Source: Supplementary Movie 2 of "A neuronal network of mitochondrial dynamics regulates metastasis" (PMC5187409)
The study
The authors examine syntaphilin (SNPH), a protein known to arrest mitochondria in neurons, and test what it does to mitochondria and cell movement in human tumour cells.

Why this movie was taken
To compare mitochondrial fission and fusion in LN229 human glioblastoma cells given control siRNA (CTRLsi, upper 15 panels) or siRNA against SNPH (SNPHsi, lower 15 panels). Each block is 3 rows by 5 columns, mainly one outlined cell per panel. Mitochondria carry mito-RFP, shown in white/grey. Tracking software adds green marks for fission (a track appears near another) and purple marks for fusion (a track ends near another); the marks are computed calls, not a second stain. Red outlines are not explained but appear to be cell borders; yellow arrows only mark the two groups. Live confocal imaging, 10 s per frame; printed clock 20 to 1010 s. Scale bar 3 µm. Calls in the earliest and latest frames may be affected by where tracking starts and stops (our inference).

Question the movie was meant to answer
Does lowering SNPH change mitochondrial fission or fusion, and if so, how?

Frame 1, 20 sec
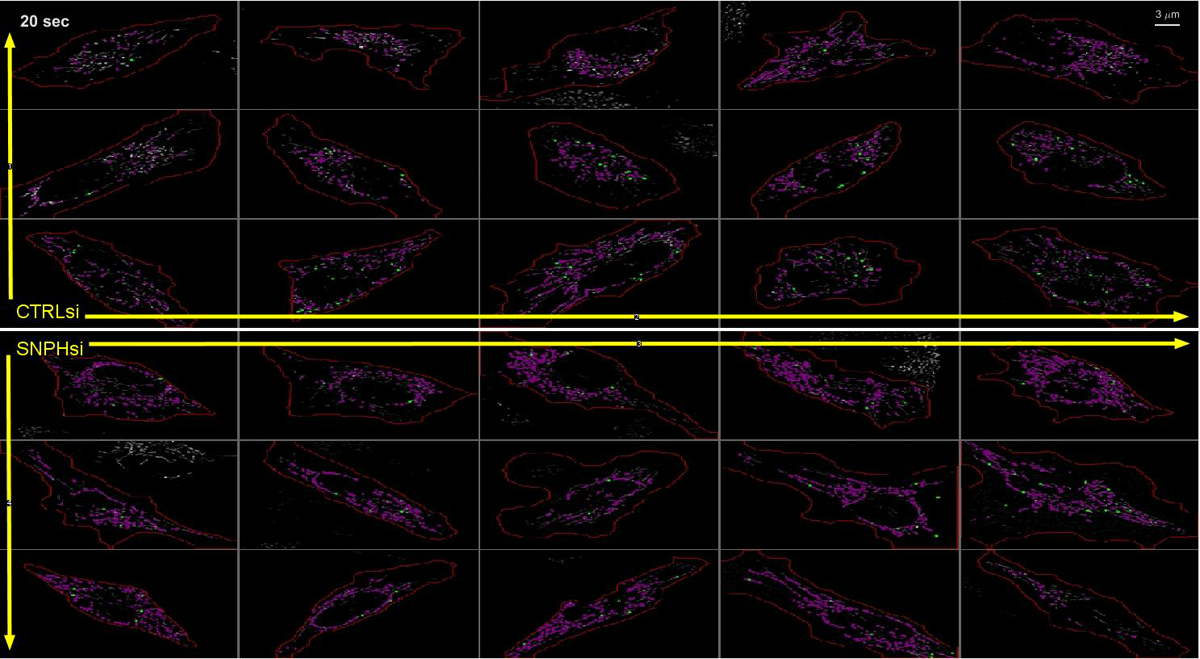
Each glioblastoma cell carries a population of mitochondria that it constantly divides and merges. In mammalian cells generally, Drp1 constricts and cuts mitochondria, mitofusins and OPA1 join their outer and inner membranes, and kinesin and dynein carry them along microtubules, so movement helps decide which mitochondria meet. In neurons, syntaphilin (SNPH) anchors mitochondria to microtubules. Knocking it down here asks whether it also influences the balance between cutting and joining in tumour cells.

At 20 s, mito-RFP shows mitochondria as short rods, dots and some longer tubules, crowded around a mitochondria-poor central region that is probably the nucleus. They thin out toward the cell margin, and in elongated cells strands extend into the processes, probably along microtubules. Cells in both groups vary widely; several SNPH-depleted cells have denser-looking perinuclear networks, but overlaid calls exaggerate that impression.

Fusion calls already cover much of the mitochondrial population in both groups, while fission calls are few and scattered. Near-simultaneous fusion of so many mitochondria is implausible, and calls this early may reflect where tracking starts, so I would not read this as a fusion burst. No SNPH effect on either rate can be judged from this single time point.

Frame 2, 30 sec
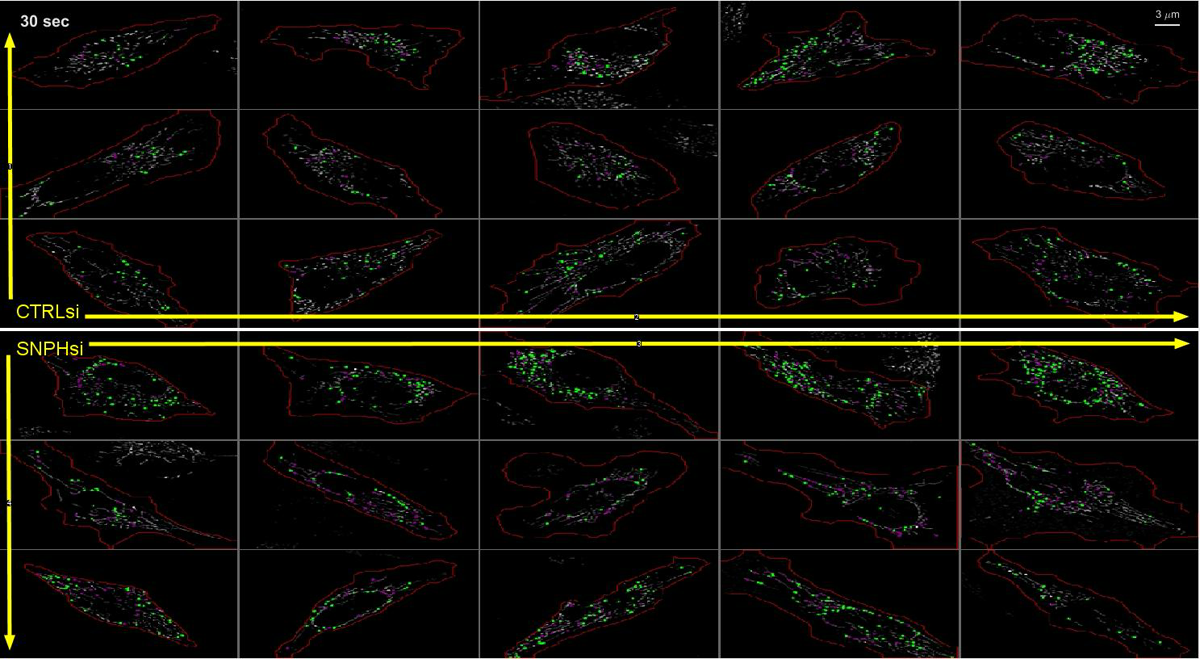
The mitochondria keep nearly the same arrangement over these 10 s, although the calls swing from mostly fusion to many fissions in both groups. Rods and tubules still ring the probable nucleus and run into the processes, with no visible fragmentation to match a wave of division. In mammalian cells generally, a single mitochondrion divides or fuses once over minutes, so a switch across unconnected cells is more likely tracks ending and restarting on the same organelles. This supports the earlier doubt about a fusion burst. Some pairs could be real kiss-and-run contacts, where mitochondria join briefly and separate, but this interval cannot single them out.

Fission calls are dense in several SNPH-depleted cells, especially in the crowded perinuclear zone, but some control cells show similar clusters. Crowding alone raises the chance that a new track starts beside another, so this excess does not yet show that SNPH loss promotes fission.

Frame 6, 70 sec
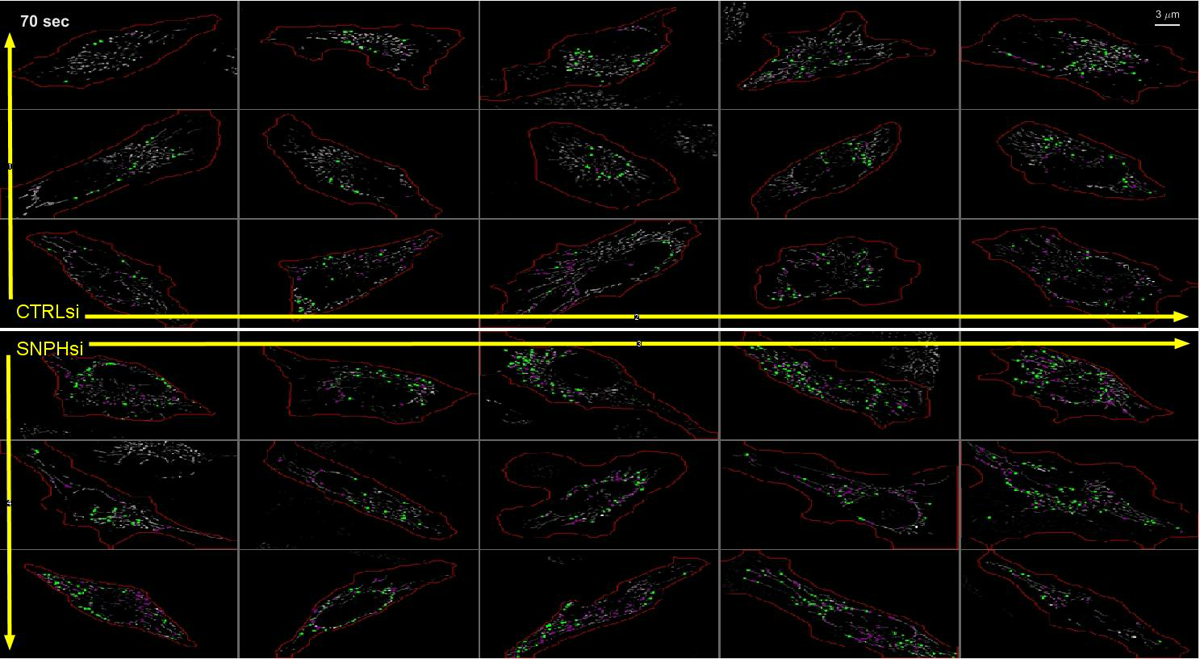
The mitochondria in SNPH-depleted cells now appear to be cut and joined more often than those in most controls, without either process visibly taking over. The start-up swing has settled, yet fission and fusion calls keep recurring side by side around the nucleus and along the processes of many depleted cells. Many control cells show only scattered calls among largely unmarked rods. The groups still overlap: some controls stay active, and calls in individual depleted cells rise and fall.

Neither group visibly fragments or builds a longer network over these 40 s, which fits roughly balanced cutting and joining, though the interval is short. Persistence beyond the first frames makes the excess in depleted cells harder to blame on tracking start alone. Mitochondria freed from SNPH anchoring may meet more partners, or SNPH may restrain the division machinery. However, faster-moving or more crowded organelles would also break tracks and inflate both calls, so per-mitochondrion rates are needed.

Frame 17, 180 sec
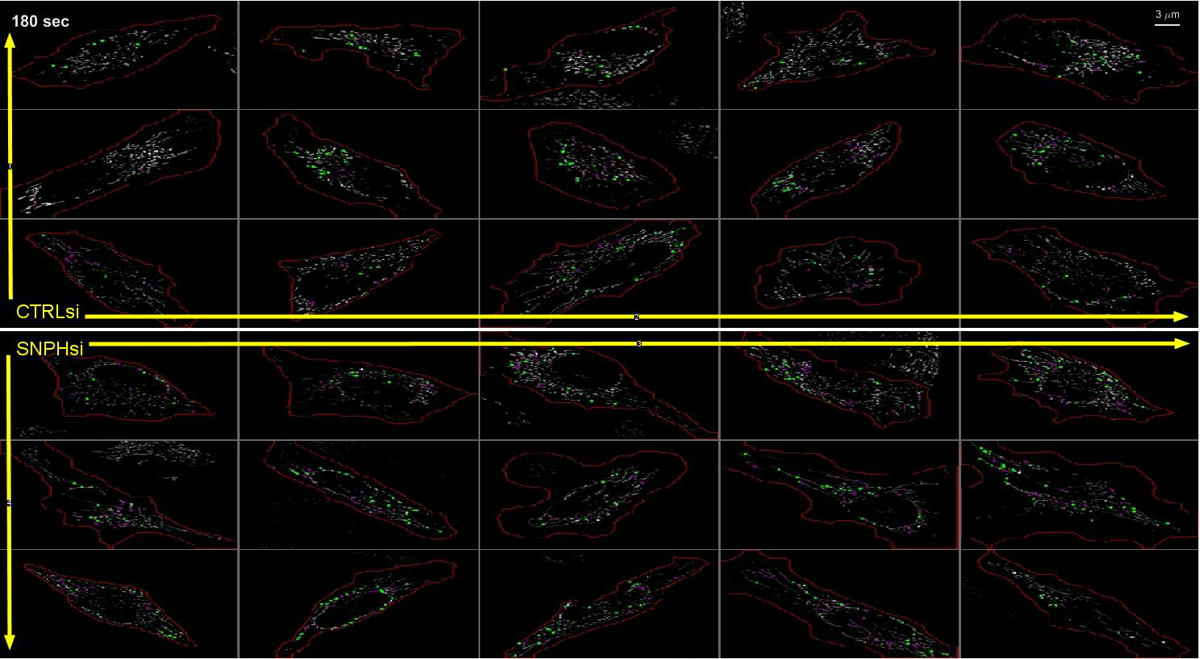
The mitochondria of SNPH-depleted cells keep being called as dividing and joining about twice as often as those of controls, averaging roughly 336 against 172 calls per frame, so the 70 s contrast was not just a momentary high. By 180 s both groups are quieter and the gap is narrower, about 270 calls against 160, with one control showing a fission cluster beside its probable nucleus.

In one depleted cell with a mitochondria-filled process, fission calls peak at 80 s, fusion calls prevail by 100 s, fission returns at 110 s and fusion at 120 s, while the strands keep their layout. Brief splits that rejoin could contribute; in HeLa cells, fission followed by fusion is the commonest pair of events (PMC3359327). But many organelles in one cell switching together fits better with tracks breaking and restarting when the strand shifts or leaves focus. Some control cells show similar swings, so the calls probably overcount true membrane cutting and joining.

Neither group visibly fragments or elongates its network, so any faster turnover after SNPH loss remains roughly balanced.

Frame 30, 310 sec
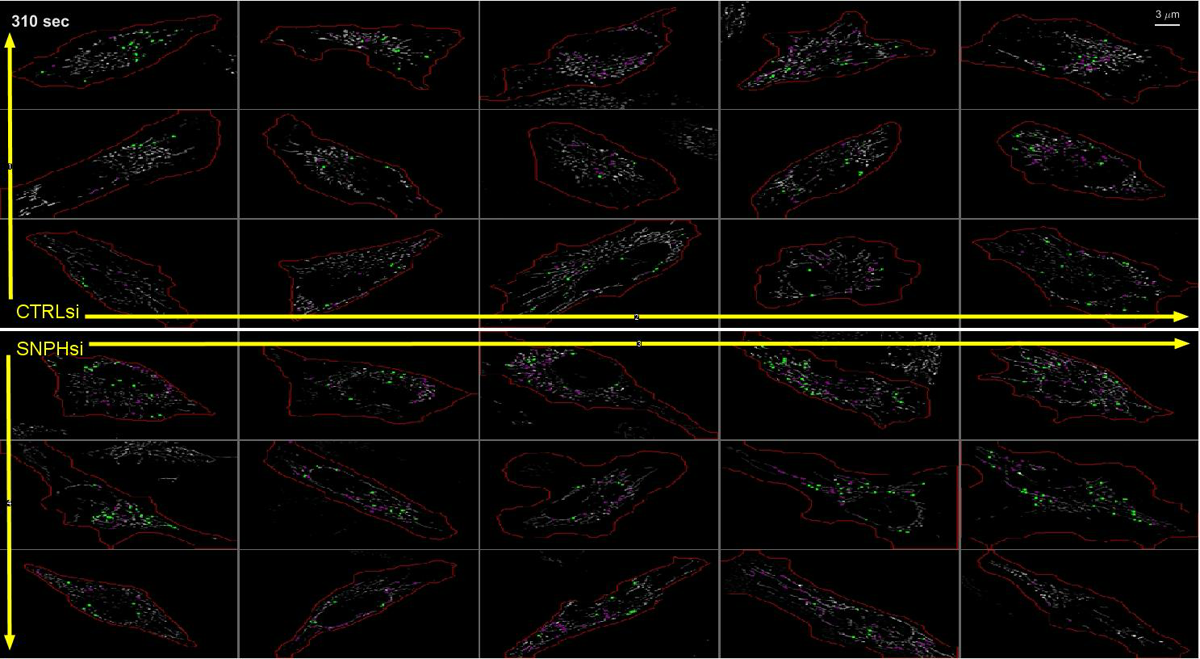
SNPH-depleted mitochondria keep cycling through cutting and joining, whereas activity in many controls comes in shorter episodes. Depleted cells carry about 1.8 times as many calls as controls over this interval. By 310 s both groups have quietened, and the gap is much as it was at 180 s, about 260 calls against 140. The overlap remains: a few depleted cells are nearly silent, and some controls are still busy.

One control with long parallel tubules shows how calls can mislead. Its fission calls jump at 220 s, fusion calls cover much the same region exactly 20 s later, and both then subside while the tubules keep their layout. A brief shift or focus change that created short extra tracks, which ended when the tubules were again read as one, explains this better than coordinated division and repair.

Persistent activity in depleted cells is harder to attribute to one such disturbance. Freer mitochondria may repeatedly meet and separate, but faster motion could also keep breaking tracks. Without net fragmentation or elongation, any added turnover still looks balanced.

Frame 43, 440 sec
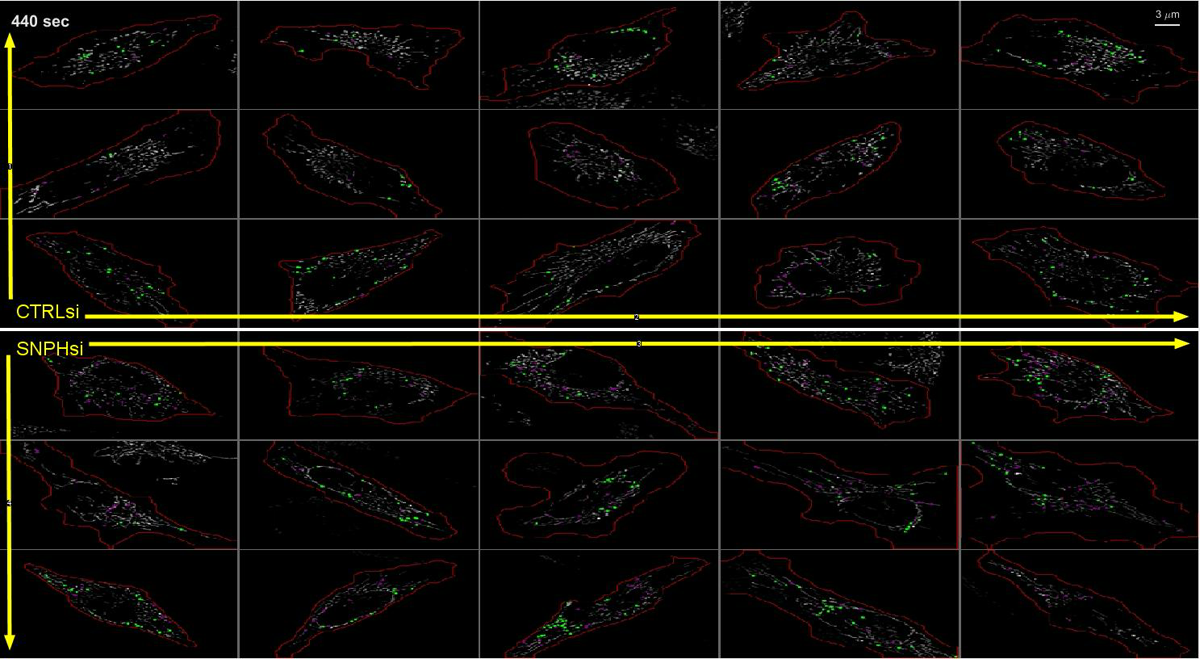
SNPH-depleted cells still divide and join mitochondria more continuously than most controls, with about 1.7 times as many calls over this interval and nearly twice as many at 440 s. One broad depleted cell carries both kinds of call throughout its perinuclear population, and most other depleted cells have at least some calls at 440 s. Several controls stay mostly unmarked, while a few gain fission clusters beside the probable nucleus, so individual cells overlap even though the groups differ.

The long-tubule control repeats its earlier behaviour: fission calls crowd one end at 350 s and a matching wave of fusion calls follows at 370 s, with the tubules intact. Two depleted cells likewise swing from mostly fission at 400 s to mostly fusion at 420 s without visible reshaping. The same 20 s delay in unconnected cells suggests the shortest track the software accepts, rather than a cellular clock. Brief splits between freer mitochondria could still contribute, but broken and rejoined tracks probably account for much of these swings in both groups.

Neither group shows net fragmentation or elongation, so SNPH loss, if it acts here, probably speeds turnover rather than favouring one process.

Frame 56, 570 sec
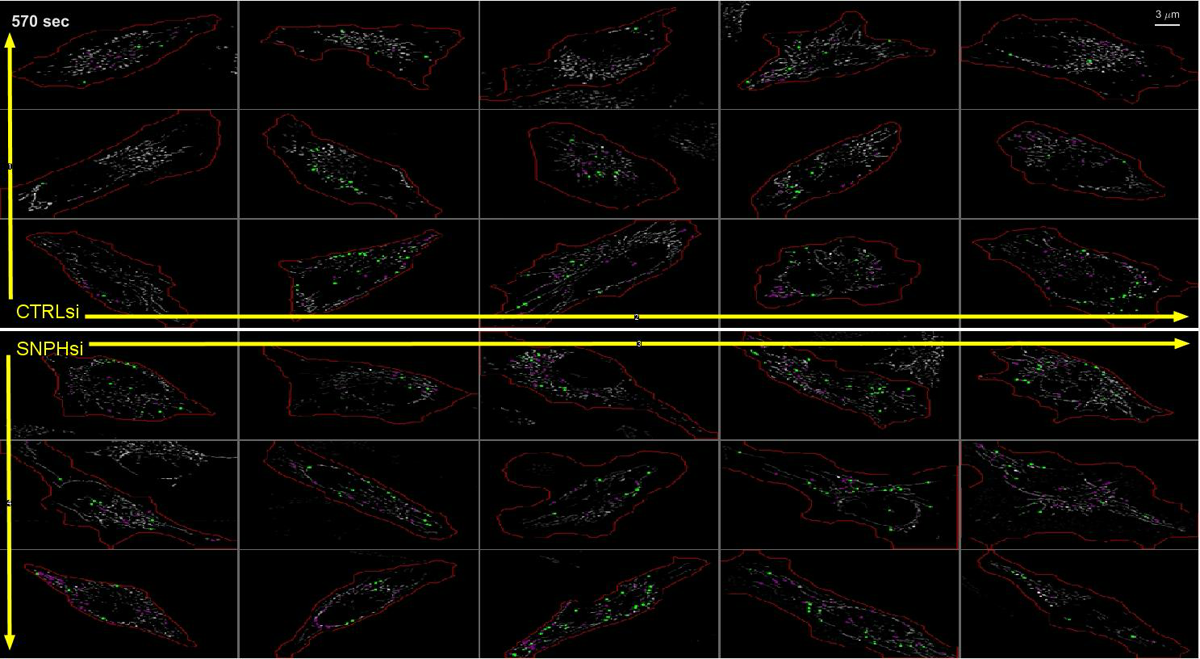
SNPH-depleted cells keep up fission and fusion calls more continuously than controls, with about 1.6 times as many over this interval and 1.8 times at 570 s. Nearly all of them carry some calls then, whereas three controls are almost unmarked. Controls are not inert: one has a fission burst around 480 s that turns into fusion calls by 500 s, and a few are still busy at 570 s.

In a branched depleted cell, fission calls at 460 s give way to fusion at 480 s and fission again at 500 s, then both persist along strands in its processes. Mitochondria are sparser there than around the nucleus, so crowding explains these calls less well. Another movie of the study shows what appears to be the same cell with long, continuous tubules in its processes and around its probable nucleus, where this rendering shows separate segments. Some calls may therefore come from one tubule read as several pieces, although real breaks along it, or unanchored neighbours touching on shared microtubules, remain possible. The layout survives each swing, against wholesale remodelling.

The broad depleted cell has partly quietened, so its steady activity was not permanent. Neither group shows net fragmentation or elongation, still consistent with balanced turnover.

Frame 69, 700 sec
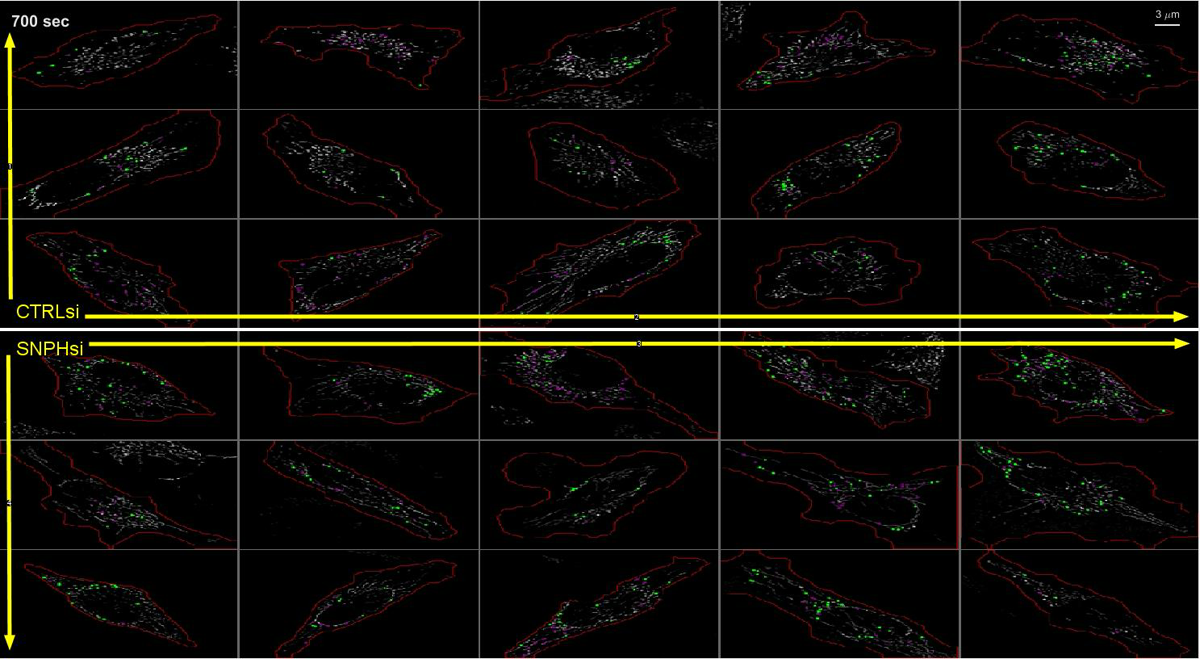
SNPH-depleted cells keep calling both division and joining about 1.65 times as often as controls over this interval. At 700 s several controls become busy, nearly every control carries some calls, and a few depleted cells have quietened, so the gap is narrower. It was wide only 10 s earlier, so this looks like a momentary fluctuation.

The same rapid reversal appears on both sides, always after 20 s. In the long-tubule control, fission calls spread along the perinuclear band at 640 s, fusion calls cover much of it at 660 s, and few remain by 700 s. A depleted cell with a crescent of mitochondria around its probable nucleus swings from fusion-rich at 670 s to dense fission at 680 s, then back to fusion at 700 s. Neither network visibly reshapes, so breaking and rejoining tracks probably contribute in both. Such disturbances can recur, so persistent calls in depleted cells do not by themselves prove real membrane cutting.

Another depleted cell repeatedly gains fission calls at one end of its perinuclear cluster, at 610 and 700 s. Freed neighbours may keep touching and parting there, or local crowding may confuse tracking. Both kinds of call remain raised together.

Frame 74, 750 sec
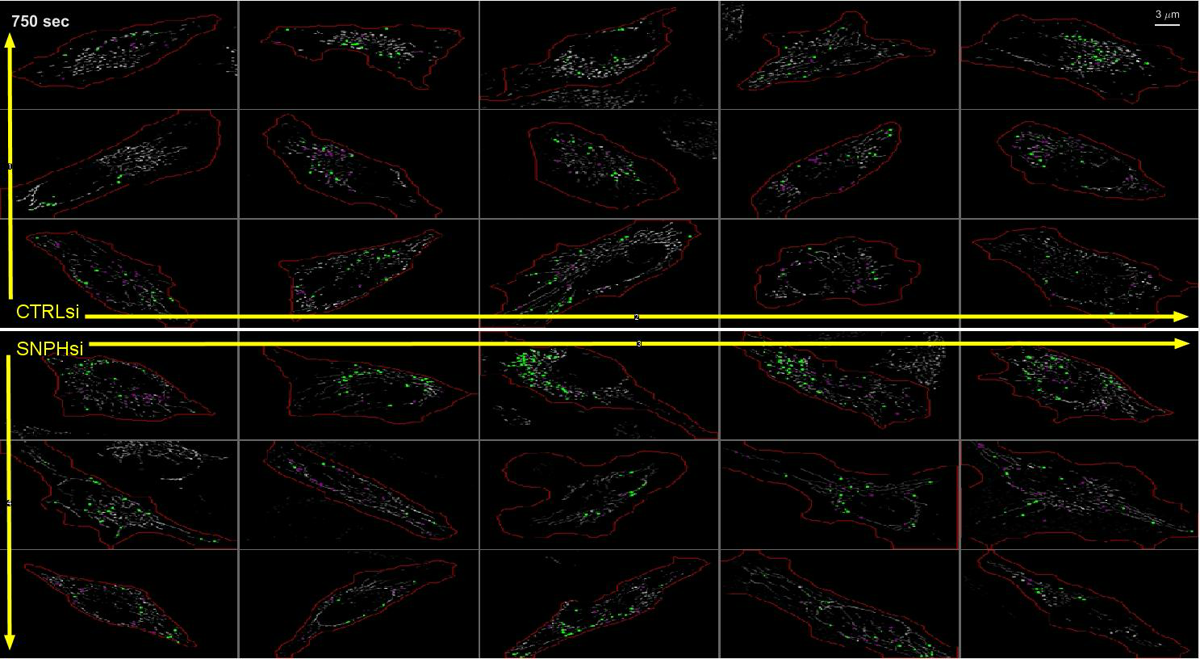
Fission calls gain the upper hand in several SNPH-depleted cells by 750 s, most strongly where their mitochondria are packed beside the probable nucleus. In the crescent cell, fusion calls stay in the majority through 730 s, then fission builds to a dense cluster at 740-750 s. It concentrates at the crowded end, while the thinner arm across the nucleus stays nearly unmarked. A neighbouring depleted cell gains a fission cluster over the same 20 s.

This is the crescent cell's second fission surge in about 70 s, yet its rods are not visibly shorter. Real cuts resealed within tens of seconds are possible, but crowded mitochondria that shift slightly and acquire new tracks explain it more simply. Controls do the same on a smaller scale: one has a fission cluster at 740 s that is mostly gone at 750 s, and another passes from mixed to all-fission to mixed calls between 720 and 740 s.

Fission calls rise in controls too between 730 and 750 s, and the group gap is small at 750 s, about 216 calls against 151. The fission bias is therefore shared, and does not show that SNPH loss favours division over joining.

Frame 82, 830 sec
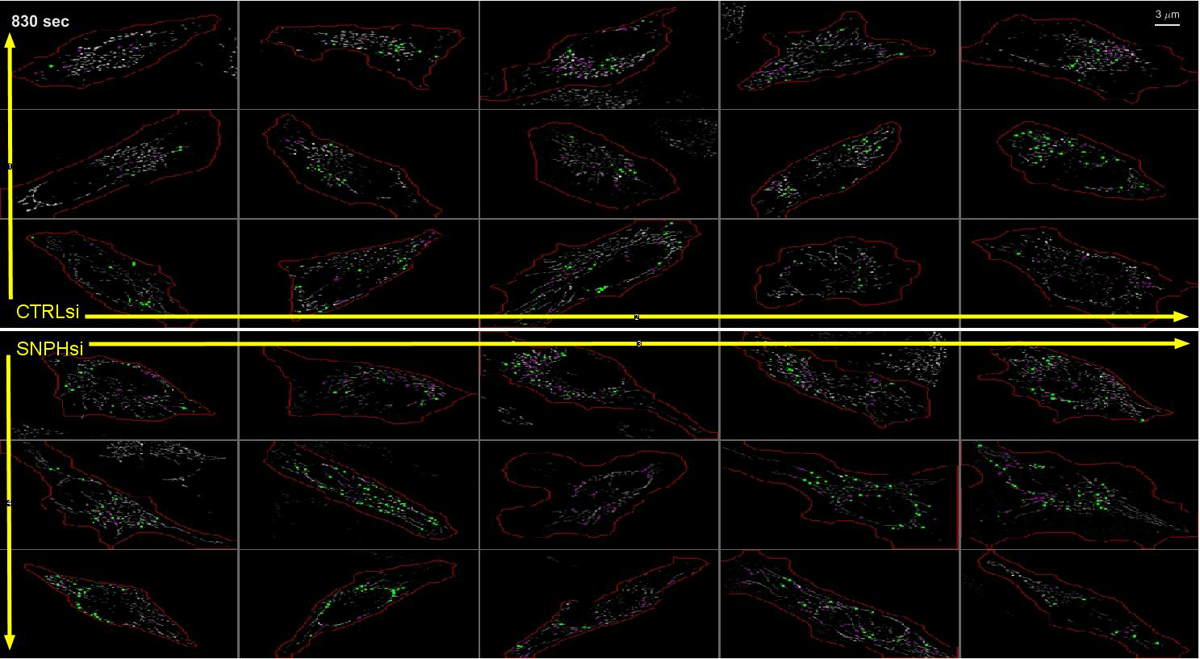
The fission surge in SNPH-depleted cells does not last, and joining calls return alongside it, so these mitochondria again look closer to balanced turnover. The crescent cell loses most of its fission calls within 10 s of 750 s, and fusion calls peak in their place at 770 s, again 20 s after the fission peak; by 830 s it carries both kinds equally. Its mitochondria keep their layout and show no visible shortening, which weakens the idea of a real wave of cutting.

Other depleted cells take over the swings. A narrow spindle-shaped cell and the branched cell both burst with fission calls at 770 s, turn fusion-rich at 790 s and are fission-rich again by 830 s, while a smaller ring of mitochondria ends with fusion calls. Unanchored neighbours may touch and part along shared microtubules, but paired reversals this fast probably also include short broken tracks.

Controls show brief clusters too, including fission at 760 s in one and a fusion-rich patch at 830 s in another, after fission calls at 810 s. Depleted cells still carry about 1.8 times as many calls of both kinds over the interval, with overlap, favouring faster turnover over a lasting shift toward division.

